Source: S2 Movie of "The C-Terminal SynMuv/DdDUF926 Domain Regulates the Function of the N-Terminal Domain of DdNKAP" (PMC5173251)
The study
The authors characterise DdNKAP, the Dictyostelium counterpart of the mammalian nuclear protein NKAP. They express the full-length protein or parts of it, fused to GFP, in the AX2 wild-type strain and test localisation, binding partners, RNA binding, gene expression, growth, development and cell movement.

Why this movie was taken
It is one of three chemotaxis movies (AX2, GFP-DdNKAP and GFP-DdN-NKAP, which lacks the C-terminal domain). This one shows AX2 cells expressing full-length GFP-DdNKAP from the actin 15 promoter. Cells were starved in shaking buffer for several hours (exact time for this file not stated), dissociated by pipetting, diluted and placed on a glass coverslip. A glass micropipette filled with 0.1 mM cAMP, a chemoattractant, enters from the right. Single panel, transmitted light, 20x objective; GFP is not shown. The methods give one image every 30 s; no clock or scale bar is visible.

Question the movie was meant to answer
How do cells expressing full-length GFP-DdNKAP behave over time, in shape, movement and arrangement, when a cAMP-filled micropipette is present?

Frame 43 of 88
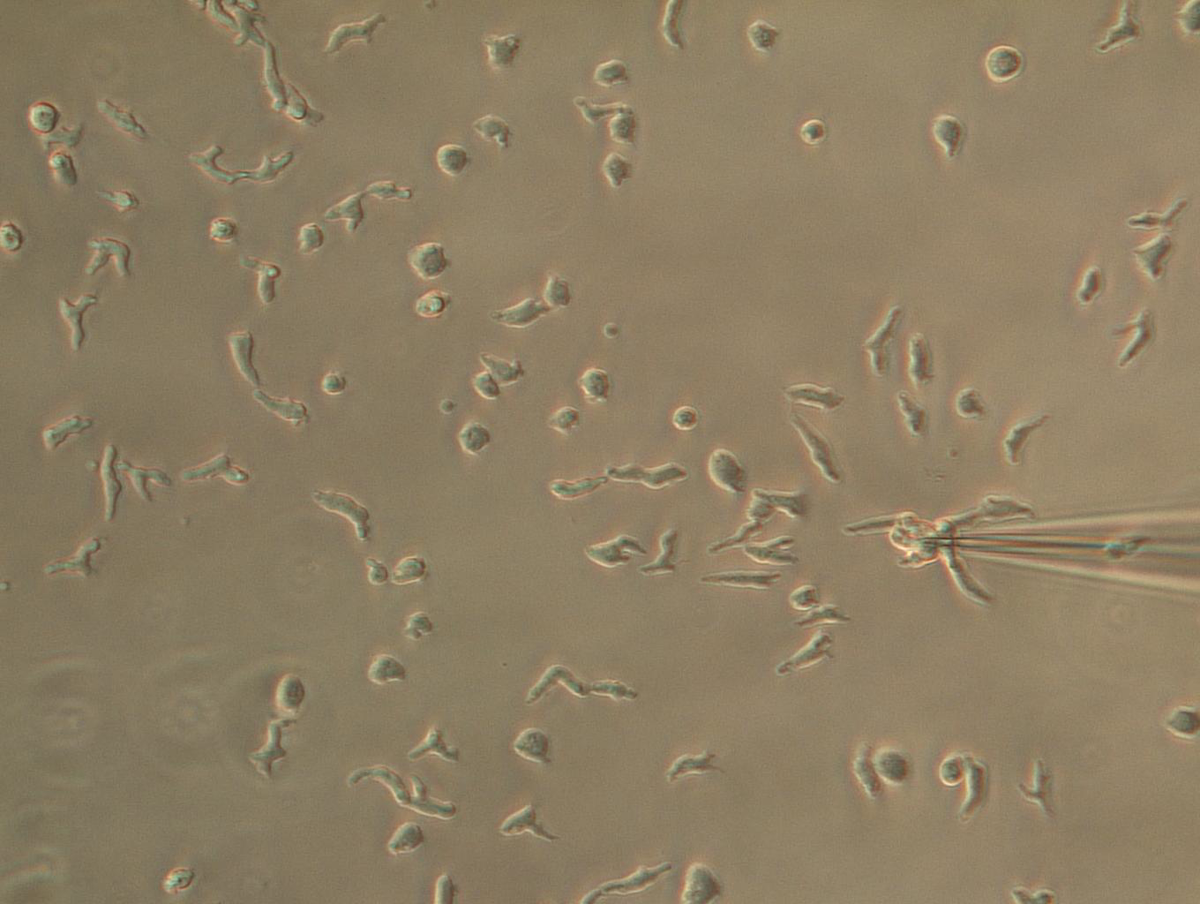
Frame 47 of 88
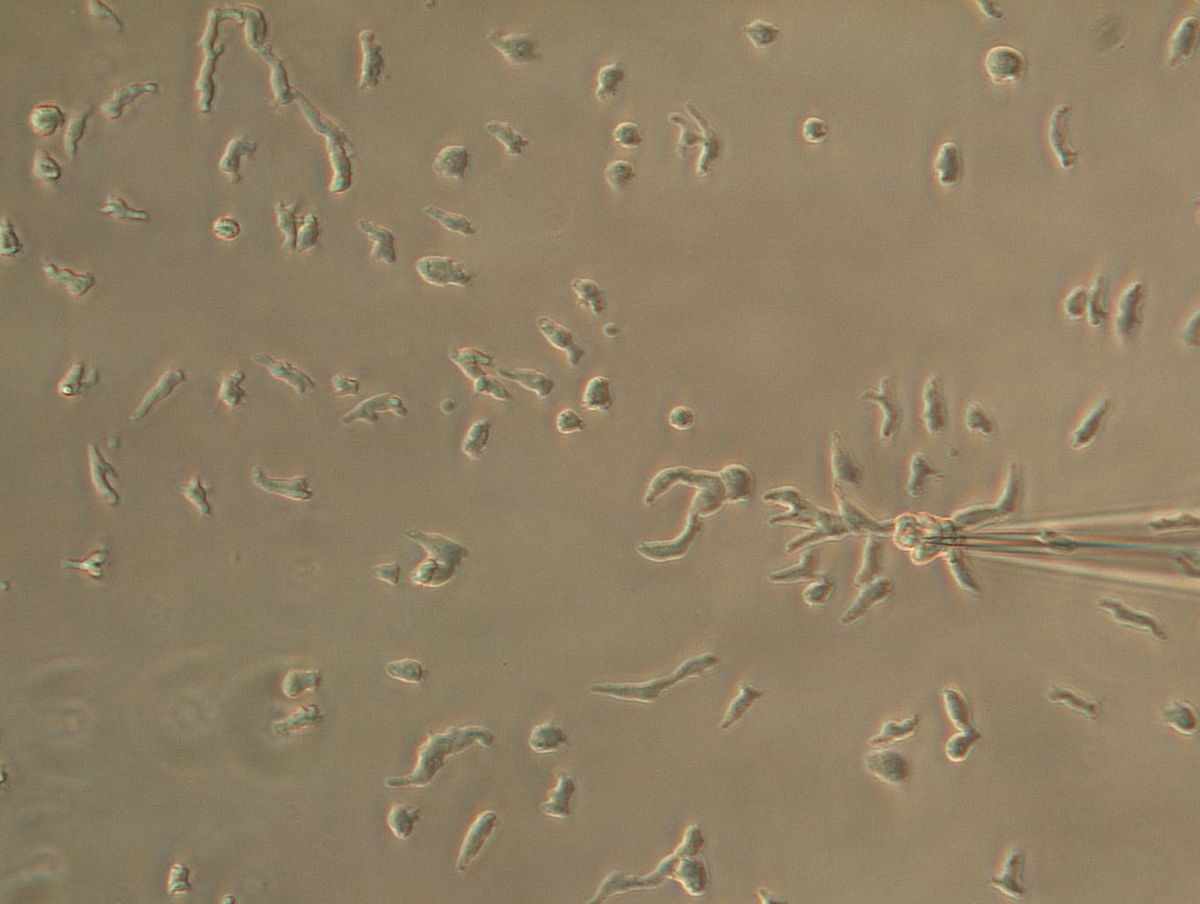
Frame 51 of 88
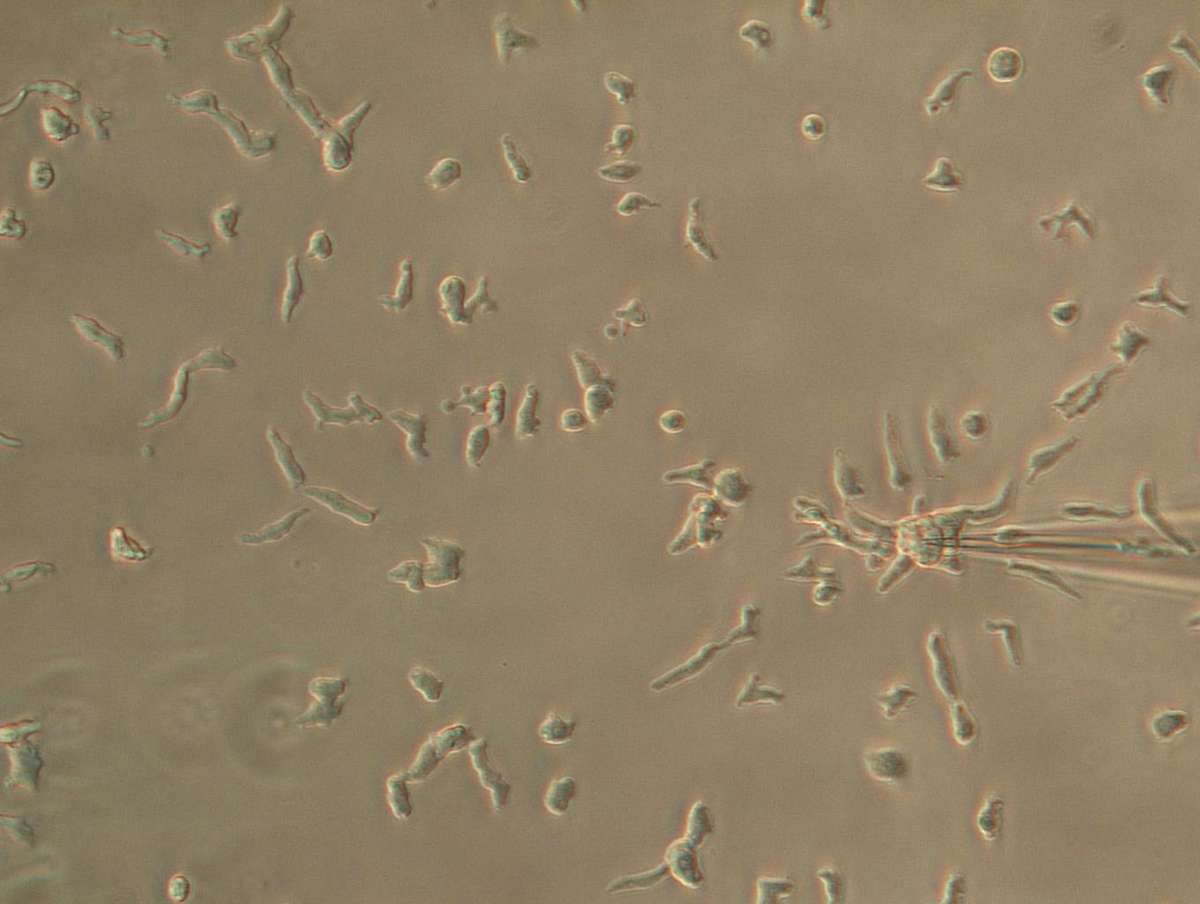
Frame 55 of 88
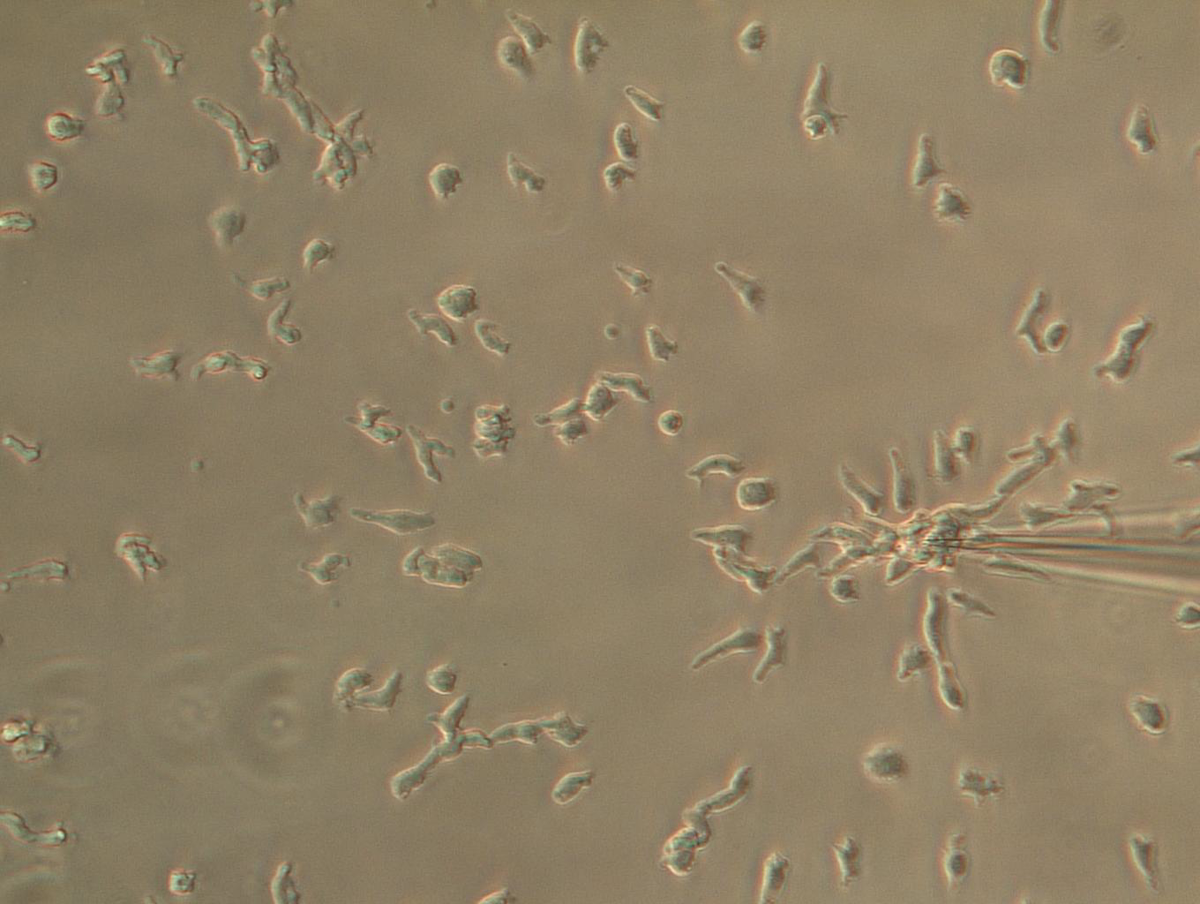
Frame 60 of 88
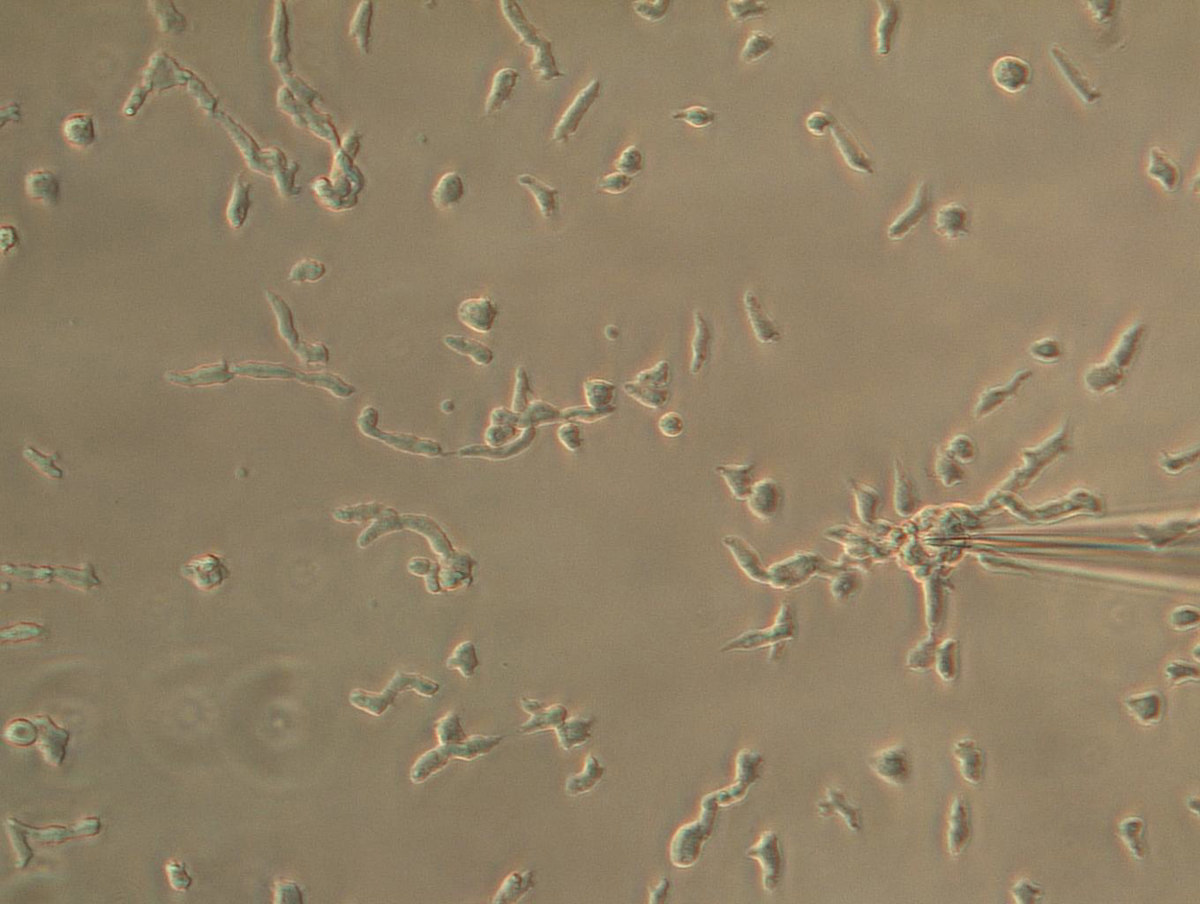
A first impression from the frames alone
Repeated tipward surges every 4-5 min although the pipette is a continuous source, with far cells delayed by about a minute. The notes record five surges (near frames 46, 54, 64, 74 and 84) separated by lulls, with cells farther out peaking later, while cells near the tip keep arriving more steadily. Established: starved cells relay cAMP in periodic outward waves. Inference: the pipette and its clump may have become the pacemaker of a relay wave, so direction and timing come from different signals. The cAMP is not imaged, the frame interval is taken from the methods, and individual groups run out of step.

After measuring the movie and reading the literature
Cells near a steady attractant source surge rhythmically
Starved amoebae around a pipette of attractant moved faster toward it about every five minutes, in five surges that each began near the pipette and reached distant cells one to two minutes later; the cause was not tested.

The tests that would settle the mechanism, cAMP imaging and relay-deficient cells, cannot be run on these movies. What follows separates the rhythm, which is seen, from its cause, which is inferred.

Starving Dictyostelium cells normally aggregate by relay: bursts of cAMP pass outward from cell to cell, and each one makes cells step inward. A pipette is meant to leak steadily, so runs and lulls would be unexpected from it alone.

In the GFP-DdNKAP movie the runs and lulls are real. From frame 40 the velocity toward the tip rises about every 9.5 frames, or 4.75 min, with farther cells delayed; the fit is about three times the best from shuffled tracks. All five surges reach far cells 1-4 frames after near cells, every one of 16 distance rings shows at least four of them, and 85 of 115 tracks follow the rhythm predicted from the remaining tracks. A measure without tracking agrees. Sideways motion is not rhythmic and the pipette is still. The effect is modest in single cells: the fit explains 3% of step variance, about a quarter of tracks do not follow, and velocity in two distance rings and right of the tip is weakly or not rhythmic.

The other movies give a mixed answer. The GFP-DdN-NKAP movie repeats the outward rhythm late, but only in the tracking-free measure. AX2 shows no outward wave, although added test waves were recovered from its tracks.

Ordinary relay from a focus at or near the tip is the best explanation, about 75%. Period and direction match published 5 min waves. The further idea that the clump sets the pace is weaker, about 30%: AX2 clumps without the wave, and a faint rhythm precedes the clump's growth here. A centre just beyond the right edge remains possible, as 7 of 40 resamples place the origin at or beyond it. Uneven release from the pipette is also possible: a diffusion-like delay fits almost as well as a linear one.

The paper's figure for this assay gives three stills and path averages, its supporting methods do not cover the assay, and its text never mentions waves or relay. The nearest paper opened, PMC3795335, has the same rhythm in aggregating cells without a pipette. Several likely precedents could not be opened. What is left as new is small: a measured relay-like rhythm inside an assay meant to show chemotaxis to a steady source. One clip per strain allows no claim about NKAP.

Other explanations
1. Relay from a centre beside the tip or just outside the right edge (about 12%). For: best coarse-grid origin is (1000,600), and 7 of 40 resamples lie at or beyond the edge; cells right of the tip fit poorly. Against: 33 of 40 lie in view.
2. Pulsed release from the pipette spreading by diffusion, no relay (about 8%). For: linear and diffusion-like (distance-squared) delays fit almost equally, R2 0.0291 versus 0.0278, so the lag does not exclude it. Against: amplitude does not fall steadily with distance (2.2 px/frame at R 250-350, 4.0 at R 650-750, though 0.6 at 750-850), and the rhythm is weak for 20 min with the pipette in place. Release was not recorded.
3. Uncoupled intrinsic speed cycles (about 2%). Against: shifting each track in time destroys the fit.
4. Stage, flow or focus artefact (about 1%). Against: still pipette, ordered lag, no tangential signal.
5. Tracking or merging errors (about 2%). Against: seen without tracking.

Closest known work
Nearest opened: PMC3795335 (passages). Same: about 5 min outward waves of cell movement in wild type, seen by frame subtraction, with inward steps. Differs: agar aggregation, no pipette source for the waves. What is left as new: the same rhythm documented around a pipette meant as a steady source.
PMC10027319 (passages opened): single-cell speed and chemotaxis follow cAMP waves; imposed optogenetic pulses at 3.5-4 min induce aggregation; clusters discussed as possible pacemakers. No steady point source.
PMC5396852 (passages opened): model in which cells above a threshold cAMP become sustained oscillators; about 300 um/min waves.
PMC3642071 (passages opened): relay in a constant linear gradient; streams and clumps, waves not modelled.
PMC4938087 (passages opened): collective cAMP oscillation in cells on glass.
PMC4164351 (tried, no matching passage).
Could not be opened: PMC2864714, PMC3120019, PMC2710833. They concern relay, pulsing and group migration and may hold the same case.

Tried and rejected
Pipette or stage drift. Whole-field synchrony (zero delay fits worse; shuffled ring order fits worse). Tangential control. S3 by tracking: failed from crowding, so absence there is uninformative. AX2 outward wave: absent despite recovered additions. Linear versus distance-squared delay: not separable. Clump as the switch: not supported, because of the early weak rhythm and AX2. Defocus rings as a drift reference: abandoned as the shift estimates jump late in the movie, probably from cells crossing. No absolute speed claimed.

